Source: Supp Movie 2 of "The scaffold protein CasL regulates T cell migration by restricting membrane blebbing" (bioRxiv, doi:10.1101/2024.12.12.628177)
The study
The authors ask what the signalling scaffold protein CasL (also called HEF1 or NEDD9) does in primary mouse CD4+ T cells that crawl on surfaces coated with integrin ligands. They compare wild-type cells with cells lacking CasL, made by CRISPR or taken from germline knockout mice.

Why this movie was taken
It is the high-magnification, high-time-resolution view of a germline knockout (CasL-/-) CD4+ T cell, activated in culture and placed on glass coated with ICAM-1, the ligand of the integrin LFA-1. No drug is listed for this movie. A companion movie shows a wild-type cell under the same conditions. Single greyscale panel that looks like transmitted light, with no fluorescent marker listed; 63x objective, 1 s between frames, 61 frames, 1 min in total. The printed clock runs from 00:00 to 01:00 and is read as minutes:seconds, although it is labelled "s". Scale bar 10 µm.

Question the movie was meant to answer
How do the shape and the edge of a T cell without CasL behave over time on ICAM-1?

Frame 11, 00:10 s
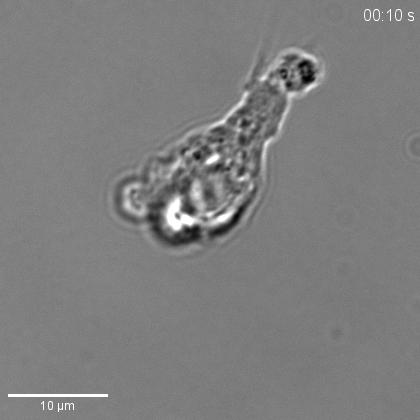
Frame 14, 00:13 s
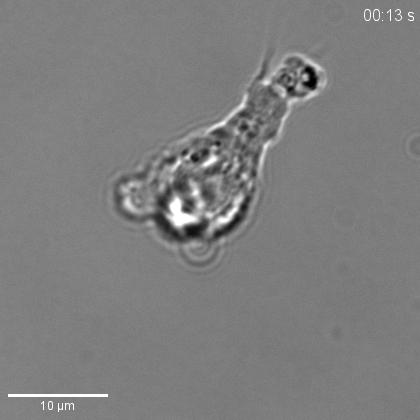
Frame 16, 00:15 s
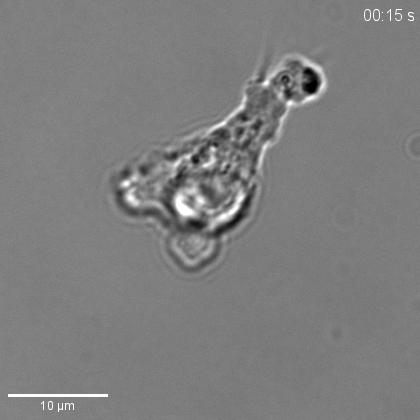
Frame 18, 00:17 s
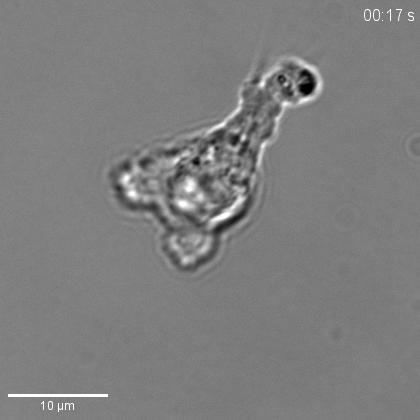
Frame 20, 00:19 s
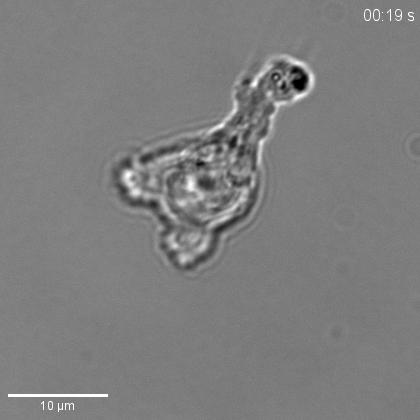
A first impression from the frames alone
Blebbing may travel around the front as a repeating one-way wave rather than firing at random sites. Ordered by site, the noted events show a repeated sequence. Pass 1: opposite flank (about 00:09), then tip (00:13). Pass 2: upper opposite flank re-inflates (00:22), lower opposite flank bursts (00:26), tip (00:29), neck-side flank (00:33). Pass 3: upper opposite flank (00:36), lower opposite flank (00:38), tip (00:43), neck-side bleb rounds into a dome by 00:48. Pass 4: lower opposite flank re-expands (00:53-00:55), then tip (00:58). I see no pass in the reverse direction. From the contact sheets, pass 3 covers very roughly 20 µm of edge in about 12 s. Circus movements, in which blebs propagate around the margin, are known in other cells, and a bleb's edge can peel the neighbouring membrane. A contractility wave or excitable cortical wave is the other obvious explanation. The background describes an unstable edge, not an ordered one. Three of the events are re-inflation or rounding rather than new bursts, and I grouped the sites after seeing the data, so this is a hypothesis.

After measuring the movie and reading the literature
Blebs fire in rough order, no proven wave
In one immune cell lacking CasL, the strongest membrane bubbles appeared in a side-then-tip order, five close pairs to none, but in two of three clear passes the edge between them did not move, and the one other untreated knockout cell shown kept no fixed direction.

The decisive tests cannot be run here: many knockout cells filmed for minutes, and a myosin or RhoA reporter to show whether anything travels. Two tests that could be run went against a wave. In two of three strong passes the edge between flank and tip does not advance before the tip bursts, and the other untreated knockout movie has no fixed direction (asymmetry P 0.35; burst pairs 3:1 or 5:6 by threshold).

A T cell crawling on ICAM-1 without CasL throws out blebs. I segmented all 61 frames and made the angle-time map the first reader asked for. Nine bursts exceed 0.8 um/s. Three of three strong left-flank bursts are followed 3-5 s later by one at the tip, and a weak fourth pair follows. The tip fires every 14-16 s. Some listed steps fail: the 00:22 're-inflation' is brightening without edge movement, and the neck-side rounding near 00:48 makes no burst. Reverse motion exists, in the first bleb's own growth and in a slow protrusion.

The strongest bursts do keep one direction in this cell, five close pairs to none (P 0.011, or 0.033 with a refractory null). Windows of 4-8 s agree; a 10 s window does not (P 0.22-0.30). Weaker bursts remove it (P 0.16-0.42). A threshold-free test of edge motion is robust to settings (P at most 0.011). But it is also positive in two of three lamellipodial movies, so it is not specific to blebs. The wild-type cell pulses about every 22-25 s.

How surprising is the order? Four simulated patches with no coupling give five or more pairs to none in 5-10% of runs if their cycles are regular, and 1-2.4% if irregular. So uncoupled patches remain viable, and some coupling is possible.

My best account is a handful of weak patches, each needing about 12-17 s to inflate and recover. That patches repeat is seen; the cause is inferred. The paper reports more myosin light-chain phosphorylation in the rear and less F-actin in fixed knockout cells, which fits pressure-driven blebbing without saying anything about order. It shows blebs of this cell in Fig 3A and counts them, but I found no statement on order or timing (Figs 2, 4, 5, S2, S3).

T-cell blebbing after Arp3 loss is the nearest paper opened. What is left as new is one cell's flank-to-tip repeat, not a demonstrated wave.

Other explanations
1) Repeating one-way excitable or contractile wave triggering blebs, about 0.17. For: 5:0 strong pairs; asymmetry P at most 0.011 in every setting. Against: margin not advancing in 2 of 3 gaps (a hidden signal could still jump them), 3-4 cycles in 1 cell, order lost when weaker bursts count, not repeated in Movie 3, sites chosen post hoc.
2) Ordinary T-cell protrusion pulse expressed as blebs, about 0.13. For: wild-type front pulses at frames 14, 34, 61 with diagonal bands and 22-25 s autocorrelation, Y-27632 cells about 20-26 s at the front. Against: knockout tip interval is 15 s; 1 cell each; faint lamellipodia are roughly segmented.
3) Circus movement, a bleb edge peeling the next membrane, about 0.07 for all passes. For: pass 3 only (flank bleb 168 to 153 deg, then gap, then tip). Against: two empty gaps; blebs stay at their sites.
4) Chance order alone, about 0.08. For: weak once all events count. Against: regular tip timing, robust asymmetry.
5) Artefact: blebs and times are real; only the 00:22 event looks optical.

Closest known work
Nearest opened: PMC7028084 (keyword passages): Arp3 knock-down primary T cells switch from lamellipodia to actin-free blebs that then refill with actin. Same: cell type and bleb life cycle. Differs: gene; no hit for circus, sequential or rotat. Left as new: only the ordered flank-to-tip repeat in one cell.
PMC5532237 (keyword passages): Dictyostelium blebs arise preferentially from concave edge beside pseudopods; pressure surges considered. Same: site selection. Differs: organism, no one-way sequence in passages read.
PMC9337749 (keyword passages): review; cortex reforming under a bleb can drive retraction or a consecutive bleb. Same: consecutive blebs expected. Differs: no rotation in passages read.
PMC8982894 (not opened, abstract opening): periodic contraction waves travel around mouse blastomeres; no blebs mentioned.
PMC5762918 (not opened, abstract opening): cortical travelling waves in immune cells; a possible hidden driver.
Circus movements are recalled background; searches returned no open paper on them.

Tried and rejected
Frame duplication or splicing: none. Upper-flank event at 00:22: no outward edge motion. Whole-front 15 s pulsation: autocorrelation of total outward motion 0.02 at 15 s, so regularity belongs to sites, chiefly the tip. One-way order including weaker bursts: not significant. One-way order in Movie 3: not found, low power. Claim that few refractory sites easily give the order: narrowed, since simulations give it in 1-10% of runs depending on timing regularity. Asymmetry test as a bleb-wave detector: rejected as specific, also P 0.014 in wild type and 0.001 in one Y-27632 cell. Tests that cannot be run here: travel of a cortical signal, many cells, several minutes, preregistered sites.

